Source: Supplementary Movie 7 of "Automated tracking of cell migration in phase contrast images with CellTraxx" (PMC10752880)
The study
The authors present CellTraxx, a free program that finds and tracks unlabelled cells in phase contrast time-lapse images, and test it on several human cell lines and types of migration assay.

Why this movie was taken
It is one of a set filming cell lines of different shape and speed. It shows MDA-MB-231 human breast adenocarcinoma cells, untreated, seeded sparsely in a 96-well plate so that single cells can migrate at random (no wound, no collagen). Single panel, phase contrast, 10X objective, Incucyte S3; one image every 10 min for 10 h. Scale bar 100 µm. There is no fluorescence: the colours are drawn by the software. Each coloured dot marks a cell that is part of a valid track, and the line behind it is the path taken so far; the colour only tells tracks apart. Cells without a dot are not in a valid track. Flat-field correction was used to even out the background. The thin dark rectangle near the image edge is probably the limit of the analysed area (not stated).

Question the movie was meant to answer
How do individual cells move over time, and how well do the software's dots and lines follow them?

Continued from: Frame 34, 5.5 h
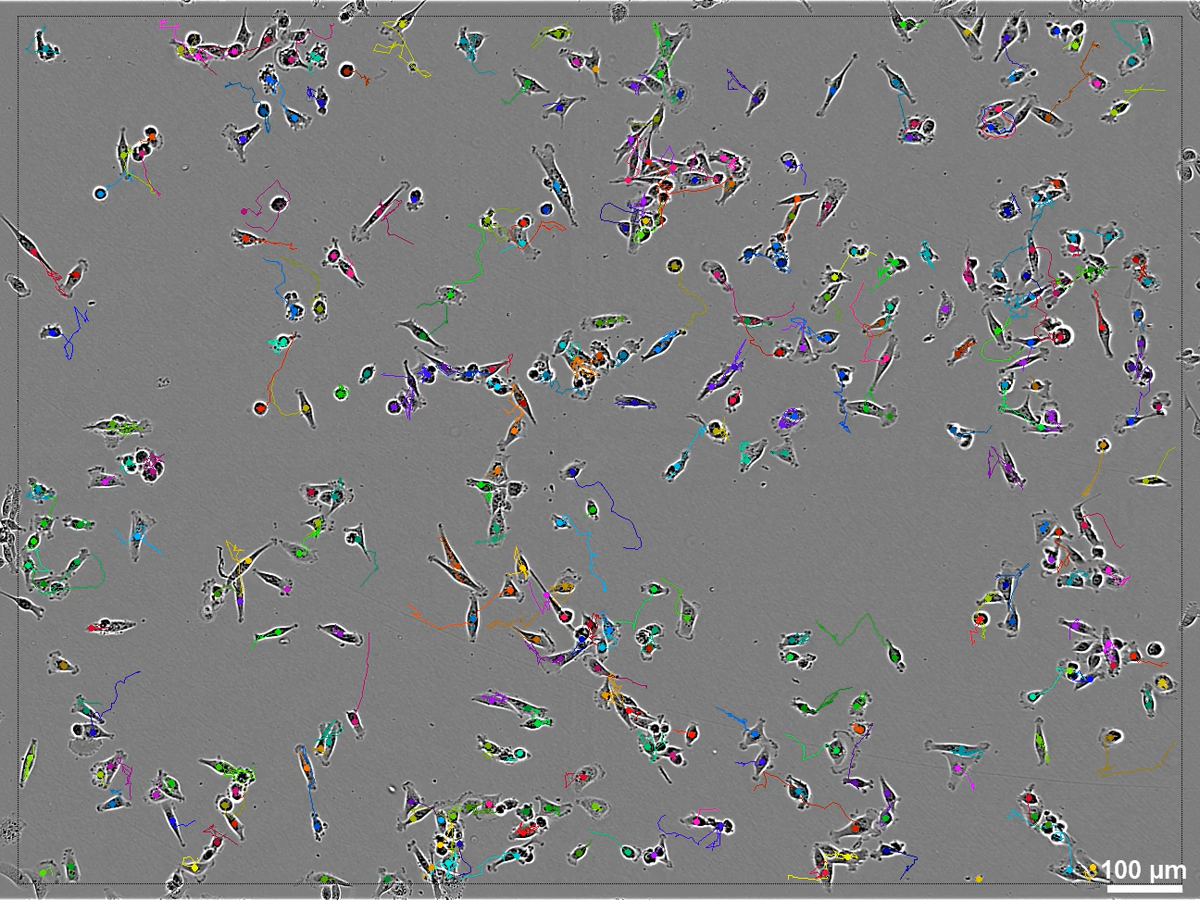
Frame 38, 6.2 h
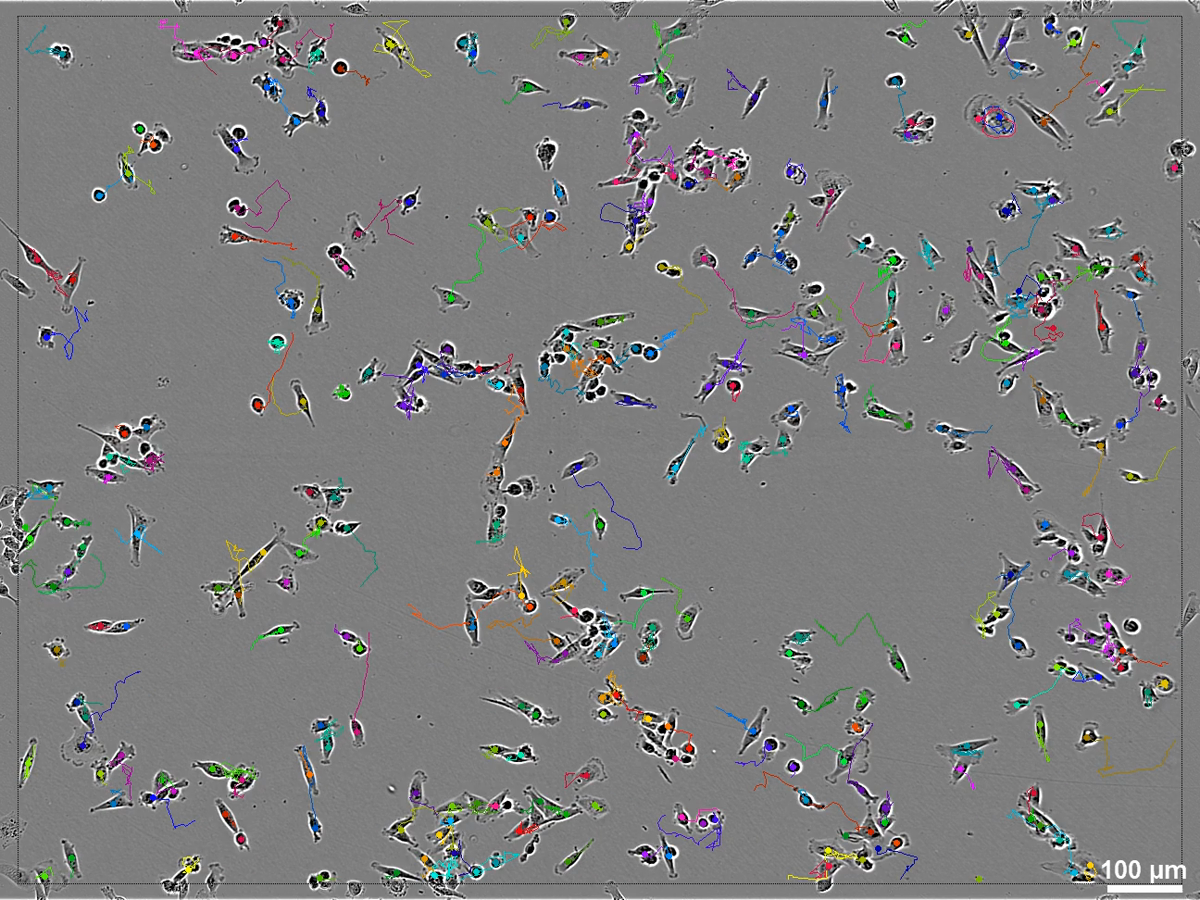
Another division follows, in a lone cell just right of centre, below the upper-centre clump. It stays a smooth sphere from 5.2 to 5.7 h, then forms two similar lobes joined at a waist by 5.8 h and keeps them to 6.2 h. Cytokinesis is the best explanation, with an actomyosin ring pinching a mitotically rounded cell, though chromosomes are not visible. The upper-left cell that rounded at 5.5 h also becomes lobed by 6.2 h.

A nearby doublet has a different origin: a spindle moves up to an already round neighbour and rounds by 6.2 h, so two spheres alone do not prove division.

Traction and release continue. The long upper-centre spindle is gone by 5.7 h, leaving a compact, granular body and a small spindle about 55 µm below it, as if overlapping cells let go and the larger one contracted. Farther right, a roughly 90 µm spindle contracts to about 40 µm between 5.7 and 5.8 h and loses contact with the cell below, as expected if its rear adhesions failed under myosin tension.

A large, flat cell at the upper right barely moves while looping tracks circle inside its outline, probably reflecting shifting detections rather than migration.

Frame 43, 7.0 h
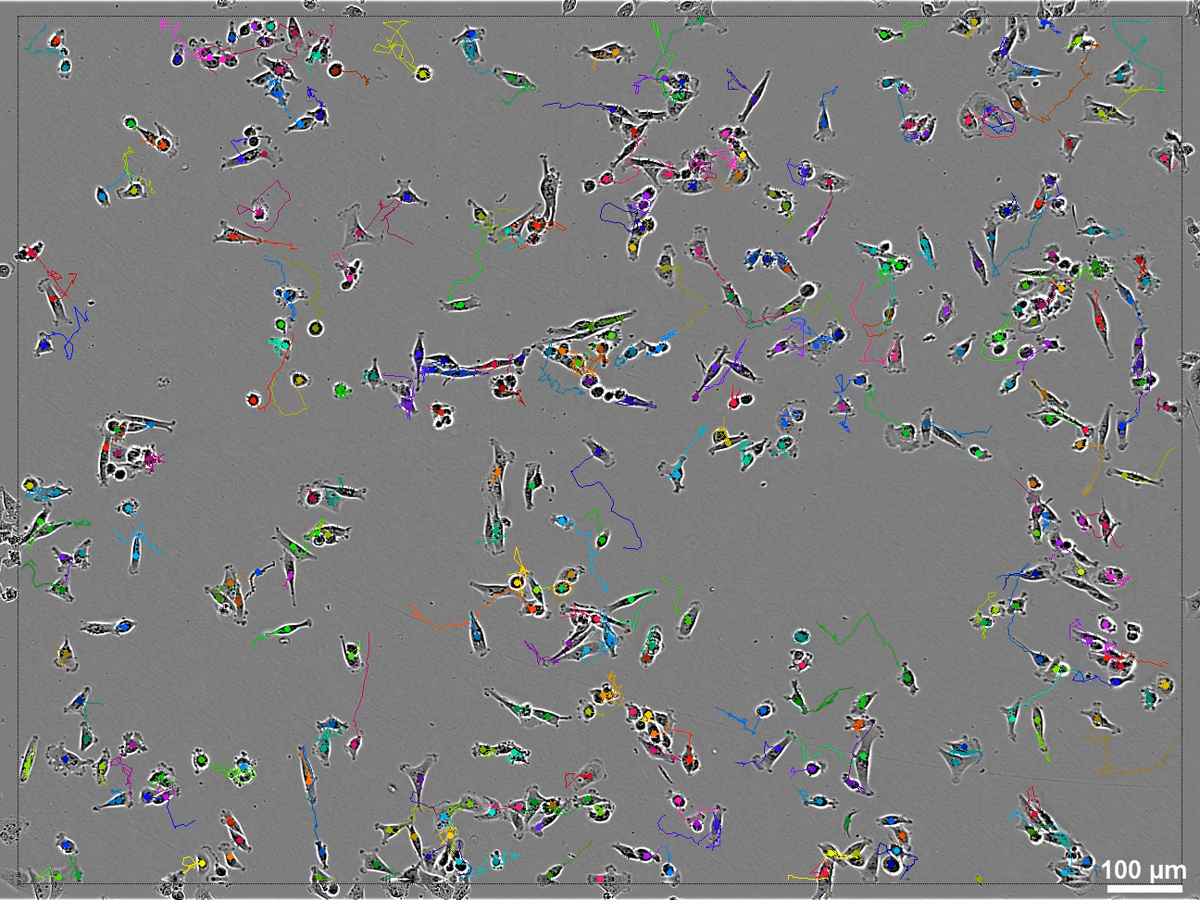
Division and regrouping run side by side. A lone sphere toward the upper left cleaves at 6.3 h and its daughters have parted by about 6.8 h. Right of centre, beside the V-shaped group, a smooth sphere becomes two bodies at 6.7 h. On the left, the cell that cleaved at 4.0 h and then spread as a single outline resolves into two daughters, with separate dots from 6.3 h and no contact by 7.0 h. A shared outline after cleavage is therefore not evidence of failure, and the two lobes below the upper-centre clump, which flatten into one ruffled outline by 7.0 h, may also hold two overlapping daughters.

The cells still join and leave small groups by extension and contraction. Left of the upper-centre clump, a compact, ruffled cell puts a process down to the group below at 6.5 h and is a spindle of about 90 µm by 7.0 h, as if adhesion at that contact lets traction stretch it. The opposite happens lower left, where a spindle over 100 µm long collapses between 6.5 and 6.7 h, as if its end adhesions failed.

Left of centre, a cell touching a vertical column of cells lets go by 6.5 h, then elongates parallel to it. This may be contact-triggered repolarisation, though one case cannot show that.

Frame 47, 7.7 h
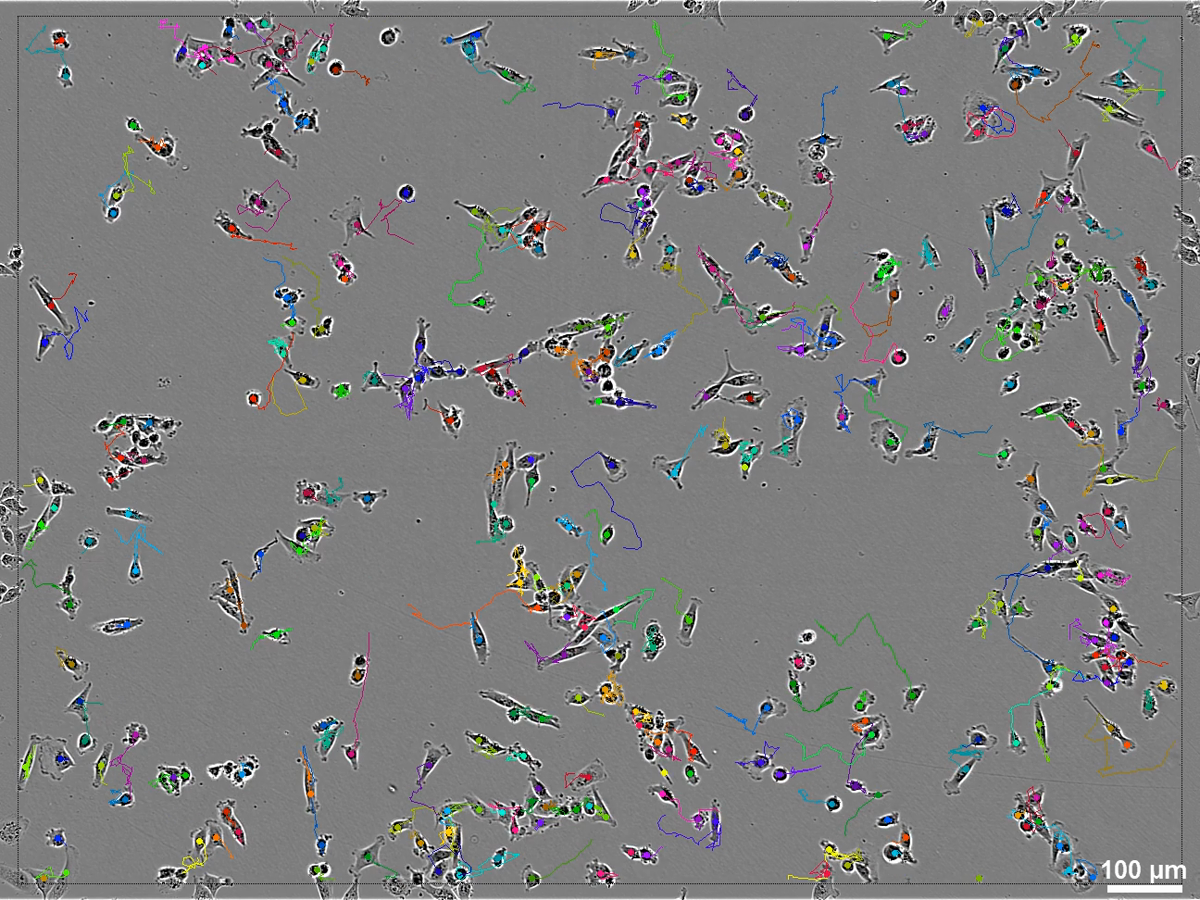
The cells are passing through rounding and recovery at several stages at once. Below the upper-centre clump, the cell that cleaved at 5.8 h now shows two bodies pulling apart, with a second dot by 7.7 h, which settles that division. Toward the upper left, a cell that has been a sphere since 6.7 h cleaves into two at 7.3 h. Next to the V-shaped group right of centre, the pair that formed at 6.7 h roughens at 7.2 h and lies as spread cells by 7.7 h, as expected when daughters rebuild integrin adhesions and actin protrusion returns.

The 90 µm spindle left of the upper-centre clump does the reverse: it keeps its length at first, tilts, then collapses into the group below by 7.5 h. Its free end probably detached while the contact end held, so myosin pulled the body toward its neighbours. Above that clump another long spindle becomes a smooth sphere at 7.2 h, as do two spread cells elsewhere by 7.3 h; mitotic entry and simple detachment both remain possible.

Near the centre, one cell continues its long looping path by curving back, a gradual steering unlike the earlier collapse-and-restart turns. A round cell near the top, a spindle until 6.7 h, shifts about 40 µm between 7.3 and 7.5 h, probably by passive transport while weakly attached, and loses its track.

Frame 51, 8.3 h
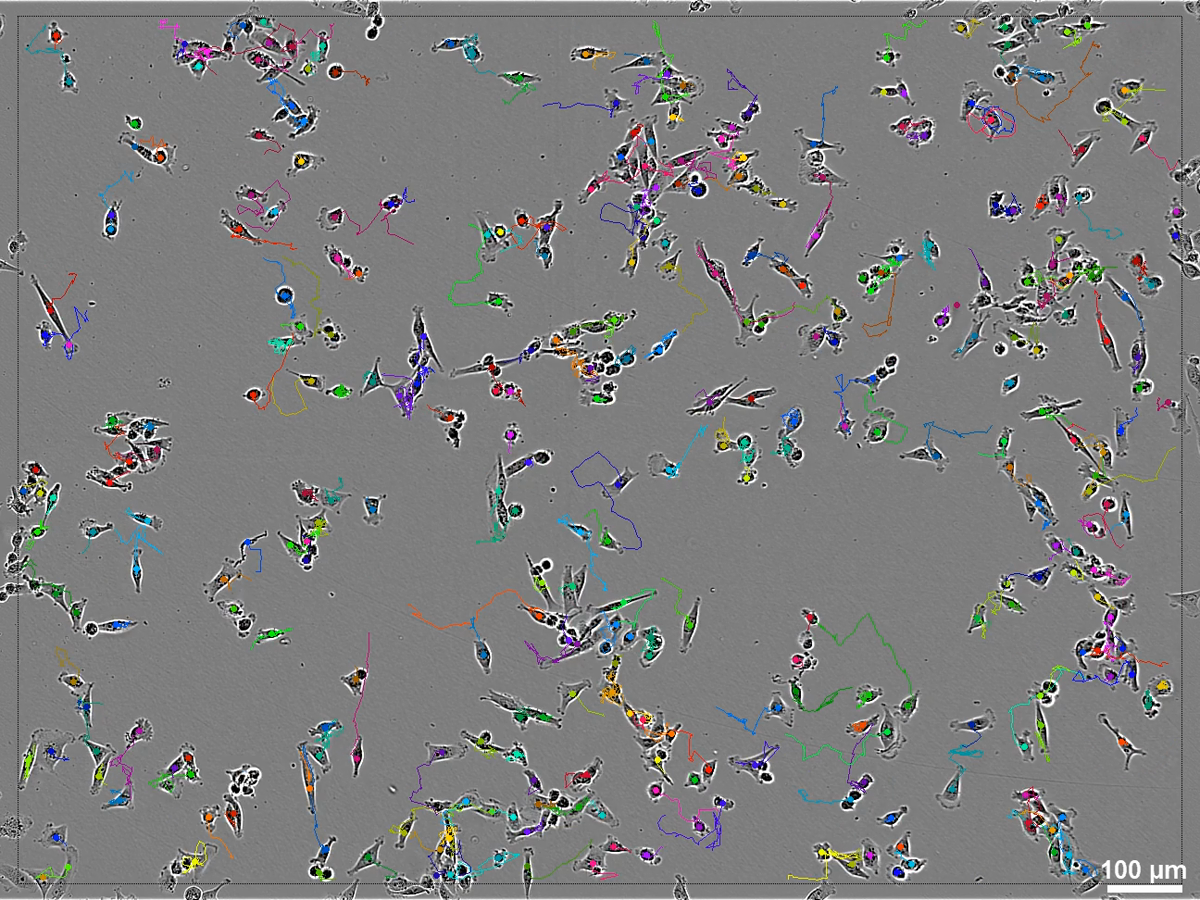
A burst of divisions marks this interval. The round cell that shifted near the top is two-lobed at 7.8 h, and the three cells that rounded at 7.2–7.3 h follow: one toward the upper left by 8.0 h, one right of centre by 8.2 h and one above the upper-centre clump by 8.3 h. Each was a smooth sphere for about 40–70 min first, so mitosis explains these roundings better than detachment. Below the upper-centre clump, the daughters of the 5.8 h cleavage are two separate cells from 8.0 h.

Extended contacts break. Left of the central clump, the string of cells joining it to the vertical column parts by about 8.0 h, leaving a spindle anchored only on the clump side; traction from both ends probably exceeded the weak cell–cell adhesion. In the tall group below, the top cell compacts and separates as a small round body by 8.2 h.

Lamella growth is clearest in the three-cornered cell right of centre: it has a broad, thin front by 8.0 h yet barely advances, so its protrusion is not yet well coupled to rear release. The looping cell contracts by 8.0 h and re-extends by 8.3 h, about 25 µm farther on, which tempers my earlier reading of smooth steering: protrusion resets may contribute to its curve.

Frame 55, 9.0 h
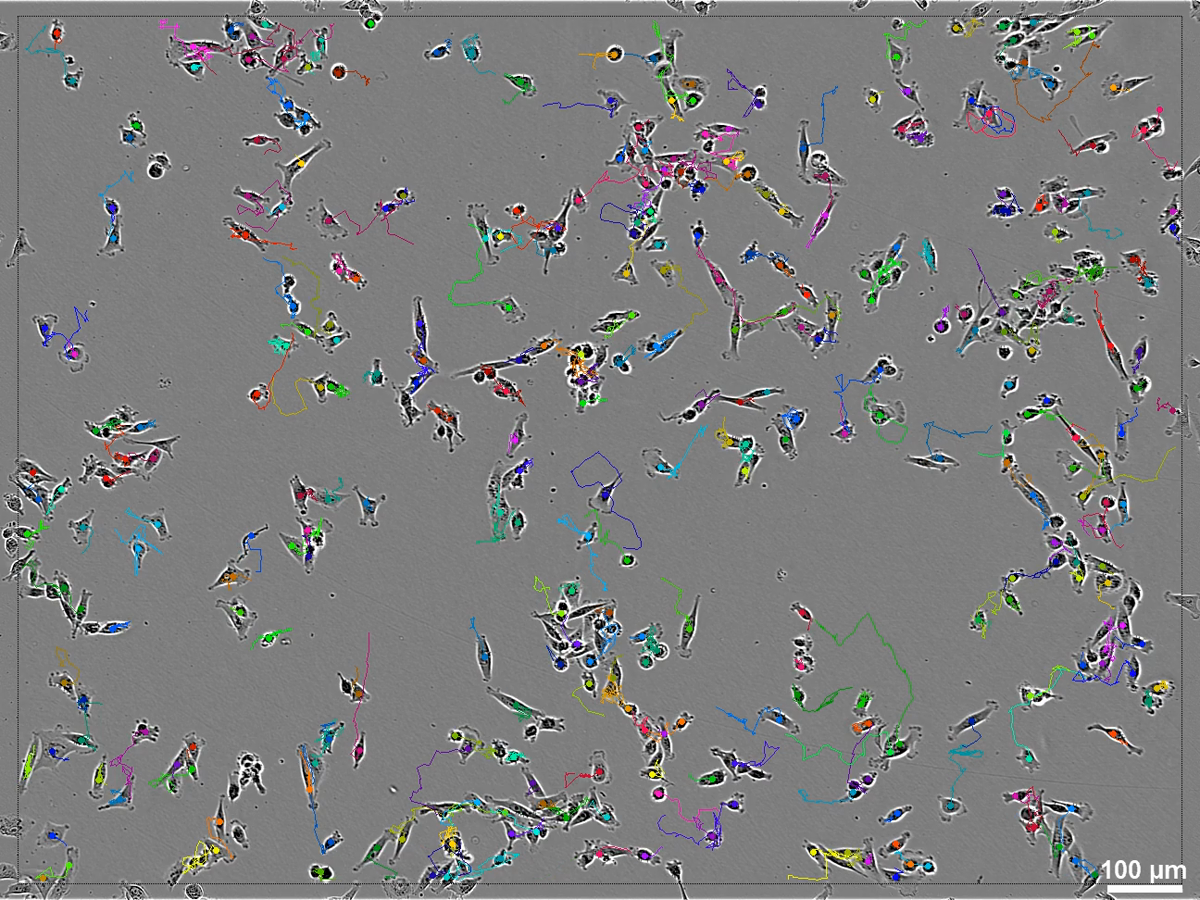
The lower-central clump's cells are losing their extended state: spindles that fanned outward at 8.3 h draw in by 8.7–8.8 h, including one over 100 µm long at the clump's right side, and several spheres line the lower margin by 9.0 h. Probably their outer adhesions failed and myosin II pulled the cells back toward their neighbours.

The recent divisions move on to recovery. Toward the upper left, the two daughters of the 8.0 h cleavage carry separate dots from 8.5 h; right of centre, the new pair settles against a neighbour; and the pair above the upper-centre clump remains rounded.

Below the lower-central clump, one of two overlapping spindles rounds by 8.7 h, is briefly lobed at 8.8 h, then flattens and elongates by about 9.0 h. So quick a reversal suits detachment and re-adhesion, but the lobes leave the cause open. A spindle near the looping cell has only just rounded.

Spreading continues elsewhere. A compact cell below the central clump becomes a spindle, and the short chain beside the vertical column flattens and branches. That column has released its three-cornered neighbour, which contracts and stays separate from 8.7 h. The looping cell reshapes but barely advances, so its persistence has lapsed for now.

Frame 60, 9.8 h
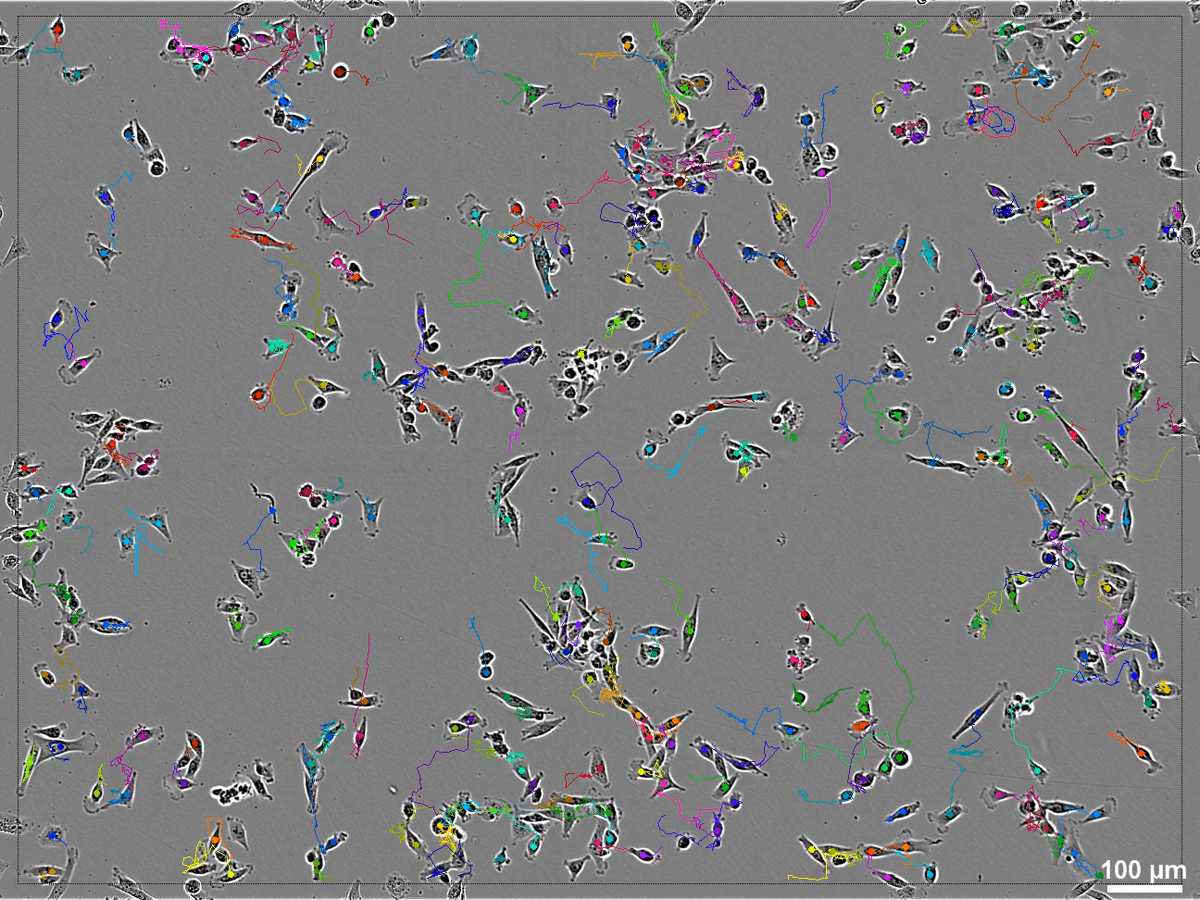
Division continues, and one isolated case shows the whole sequence. Left of the lower-central clump, a spindle rounds by 9.2 h, stays a smooth sphere to 9.5 h, is cut in two at 9.7 h and is two small, similar round bodies by 9.8 h. No free neighbour was close enough to join it, and the timing matches the earlier divisions, so cytokinesis is likely, although chromosomes are not visible.

A round cell beside the central clump disappears from there after 9.2 h, and one appears over 100 µm away by 9.3 h. If it is the same cell, that is probably passive transport; it then spreads into a three-cornered shape by 9.7 h, as new adhesions support protrusion. The clump loosens, and the string on its left lets go of it and rejoins the vertical column, so weak contacts can re-form.

Right of centre, a bright sphere appears against a flat cell at 9.3 h, and by 9.8 h that group is a pale, many-lobed body; apoptotic blebbing is plausible. The looping cell has contracted again with little advance.

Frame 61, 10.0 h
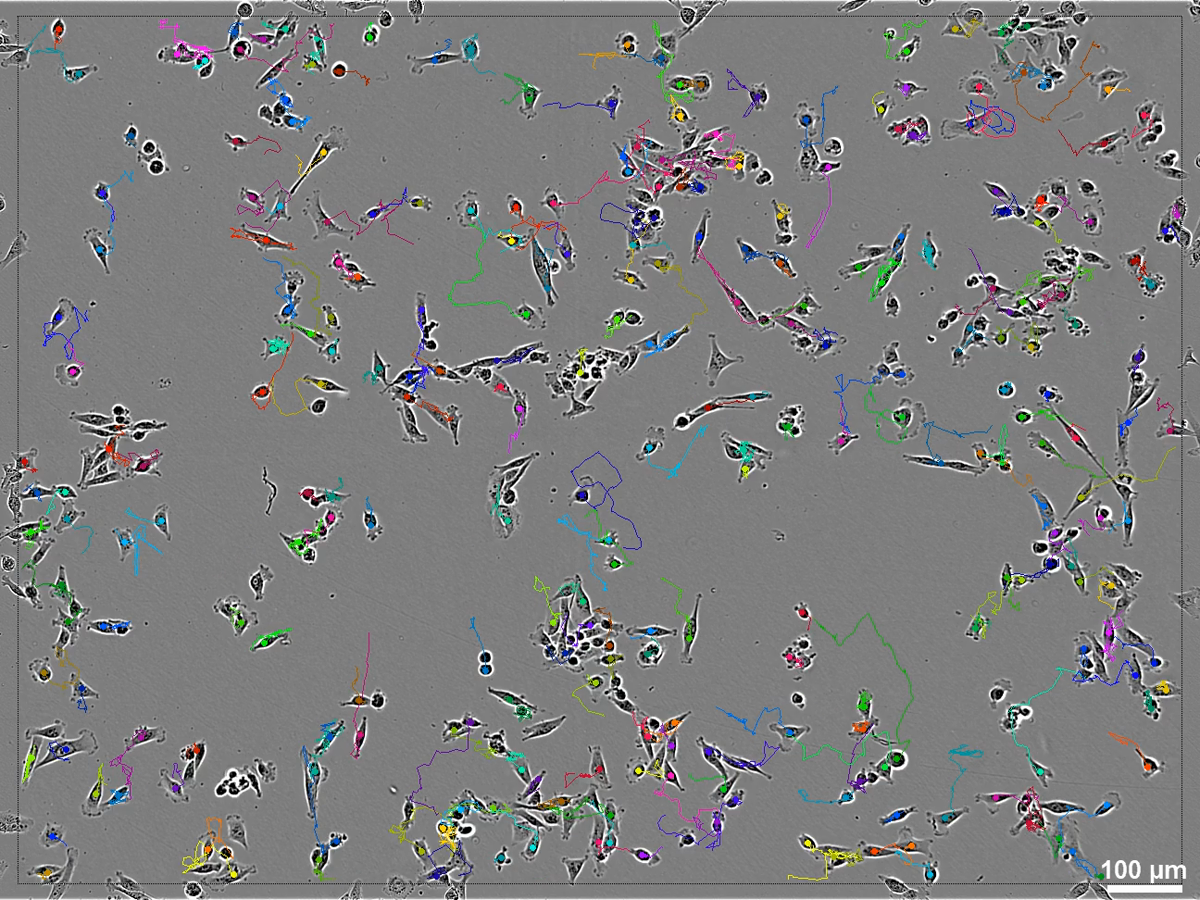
The cells end the movie as they have behaved throughout, reshaping within one 10 min step while mostly staying put. The two small round bodies left of the lower-central clump remain paired, similar in size and smooth-edged, which strengthens the cytokinesis reading; neither has visibly spread again yet.

Contraction dominates elsewhere. At the lower right, a spindle of about 90 µm becomes a nearly round body, probably as its end adhesions fail under myosin tension. The lower-central clump draws in its long upper-left spindle, and the string on its right shortens into separated compact cells, so several weak contacts are lost. Right of centre, the many-lobed body now shows a few distinct rounded lobes, still compatible with apoptosis but not proving it.

On the left, a track runs from a cell to a thread-like structure and its dot is now gone, so that path mixed two objects. Isolated cells therefore give the most trustworthy tracks, and many of these show modest net travel despite vigorous shape change.

